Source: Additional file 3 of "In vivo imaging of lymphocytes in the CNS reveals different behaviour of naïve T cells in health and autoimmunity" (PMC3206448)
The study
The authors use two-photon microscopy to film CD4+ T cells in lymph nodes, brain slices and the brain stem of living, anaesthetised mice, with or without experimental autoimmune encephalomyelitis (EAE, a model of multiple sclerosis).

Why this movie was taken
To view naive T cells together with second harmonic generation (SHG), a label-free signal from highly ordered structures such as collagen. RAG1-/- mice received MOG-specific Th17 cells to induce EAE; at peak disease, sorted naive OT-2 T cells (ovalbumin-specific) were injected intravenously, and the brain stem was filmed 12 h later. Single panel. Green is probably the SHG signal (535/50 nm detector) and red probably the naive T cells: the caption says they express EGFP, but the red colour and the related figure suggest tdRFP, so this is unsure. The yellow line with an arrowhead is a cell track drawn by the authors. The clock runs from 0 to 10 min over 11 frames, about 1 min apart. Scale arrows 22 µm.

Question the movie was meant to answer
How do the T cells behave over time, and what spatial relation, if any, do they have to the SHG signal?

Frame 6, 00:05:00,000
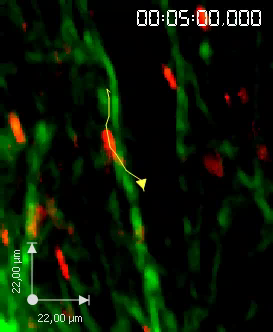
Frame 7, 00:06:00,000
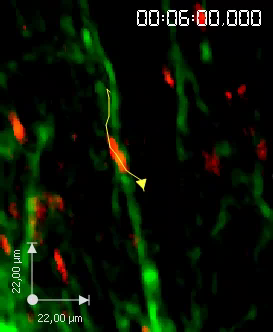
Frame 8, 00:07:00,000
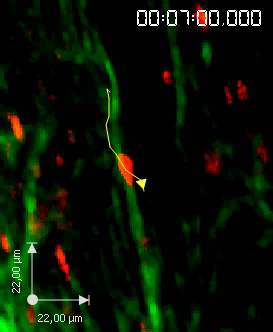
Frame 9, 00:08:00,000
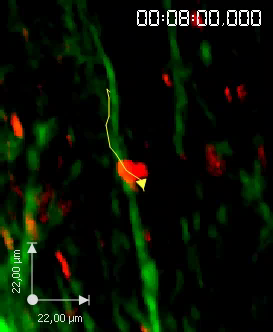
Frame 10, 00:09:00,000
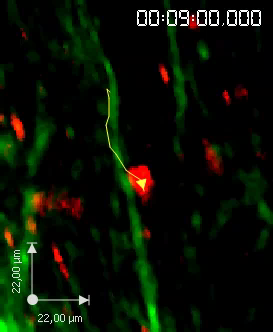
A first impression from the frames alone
Slim while overlapping the strand, then suddenly broad on its far side: possible squeeze past or through a fibre layer. Seen: the cell thins and dims at 5-6 min as it comes to overlap the strand. At 7 min its centre has just passed the strand's midline. At 8 min a broad, strongly labelled lobe appears on the far side, while the part over the strand still carries SHG-channel signal. By 9 min the body has gathered on the far side, and at 10 min it is compact and parallel to the strand. Established: migrating leukocytes deform when passing narrow gaps, with the part already through often expanding first. Inference: the order thin, half-and-half, broad and then compact fits passage through a constriction beside or within the strand, perhaps a vessel sheath or perivascular boundary, better than simple sliding along a rail. Alternatives: the cell dipped out of the focal plane and returned, a second cell overlapped it, or it passed freely over or under the fibre.

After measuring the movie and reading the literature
T cell narrows then widens crossing a fibre
One T cell in an inflamed mouse brain stem looks thin while it overlaps a fibre and suddenly broad on the far side, but one of ten moving T cells in a companion movie made an equally abrupt change with no fibre seen on its path, so whether this cell squeezed through a gap cannot be told.

The test that would decide this, cell volume and depth relative to the fibre, cannot be run on a 2D panel. What follows concerns one cell making one crossing.

Seen: the T cell keeps to the left of a second harmonic (SHG) strand, crosses it in projection and leaves on the right. It is 6.9-8.4 µm wide at 0-4 min, 5.4, 4.6 and 5.5 µm at 5-7 min, 10.3 and 9.2 µm at 8-9 min, and 6.4 µm at 10 min. It straddles the midline at 6-7 min. Green under it is the strand, since those pixels do not step up when it arrives. 'Dims' is mostly loss of area, with much of the cell near display maximum.

Is that a squeeze? Projected area falls to about 60% with almost no lengthening, there is no two-lobed waist, and narrowing begins before the centre crosses. The strand does not bend by about 1 px or more, while an inserted 3 px bend is recovered. Area is similarly low at 1 and 10 min. These points weaken the squeeze but do not exclude it; a stiff strand need not bend.

The control is weaker than I first reported. With stricter outlines, 1 of 10 moving tracks in Additional file 1, 1 of 47 steps, widens at least 1.6-fold in a minute, as the main-movie cell does in 1 of 10 steps. That cell, 4.8 to 8.7 and then 9.9 µm, has almost no persistent fibre signal on its path. It shows that a fibre crossing is not needed in view for such a jump. It does not make the jump common, and suppressed SHG may hide a fibre, since faint linear traces survive elsewhere.

Optics are unstable: SHG halves, neighbours change size and the tissue drifts 1-2 µm, correcting my earlier near-zero figure. The cell does not follow two neighbours closely, so shared defocus alone is insufficient.

I favour shape change and turning with part of the cell out of section (about 55%); a squeeze is about 25%, mainly out-of-plane movement 15%, a second cell 5%. Cause is untested.

All five figures and both other movies were opened. The paper shows migration along fibres and contact duration, not shape or crossing. SHG occurs near and away from vessels, so no sheath can be named. The nearest opened outside work shows CD4 T cells crossing narrow pores and crossing labelled reticular sheaths. What is left is a single unexplained shape sequence.

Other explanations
1. Squeeze through a gap in or beside the strand or a boundary (about 25%, raised). For: order thin, straddling, broad far lobe, compact; width 4.6 to 10.3 µm; a comparable jump in only 1 of 10 control tracks. Against: no hourglass with two lobes; narrowing precedes the centre crossing; no strand bending of about 1 px or local SHG step, though a stiff strand need not bend; no boundary label, no z. n=1.
2. Out-of-plane excursion as the main cause, with little true shape change (about 15%). For: area loss without elongation; falling SHG and shrinking neighbours. Against: weak correlation of the cell's area with two neighbours (r=0.29, 0.07); the upper-right neighbour stays small when the cell broadens, so a common focus shift alone fails. An individual dip remains possible.
3. Second cell overlapping at 8-9 min (about 5%). For: sudden area gain, two-lobed outline, display saturation. Against: no separate object beside the cell at 7 min and no pair at 10 min; the frame 11 split in a check is the drawn arrow.
4. Splice or repeated frame: not seen in the main movie. Lateral drift is real but only 1-2 µm over 10 min.

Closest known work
Nearest opened: PMC3206448 (source): same movie, movement along SHG fibres and contact duration. What is left: the sequence of widths in one cell as it leaves the fibre, with no tested cause.
PMC4755752 (opened in passages): LPA promotes CD4 T-cell migration across 3 µm pores and T-cell elongation, linked to motility in the dense lymph-node reticular network. Same: T-cell deformation in reticular confinement. Different: lymph node and in vitro, cause tested, no CNS fibre.
PMC9715433 (opened in passages): intravital 3D tracking of T cells crossing the labelled reticular-cell sheath of lymph-node venules. Same: crossing a reticular layer in vivo. Different: labelled boundary, no CNS; I found no width measure in the passages read.
Not opened, search openings only: PMC6250837 (neutrophil nuclear deformation at barriers), PMC6813462 (T-cell motility in inflamed CNS), PMC12504616 (glia limitans imaging). Wilson et al. on Toxoplasma-induced SHG fibres is known here only through the source discussion.

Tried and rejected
Rejected: my first Additional file 1 count (4 of 47 width steps), which included merged or fragmented objects and a duplicated last frame; the stricter rule gives 1 of 47. The second example cell (5.6 to 8.2 µm) does not reach 1.6-fold and is no longer used as an equal. Rejected: first registration result, tied to static overlay. Rejected: shape fits including the drawn track. SHG bleed-through: none. Strand bend: none of about 1 px or more, with a positive control. Crossing-specific SHG gap: intensity is patchy, with dips near y 177-185 in frames 1-2 before arrival. Common focus shift: not sufficient. Additional file 2: crowded, rejected as control. One script failed on an unsupported option and was rerun as a check.

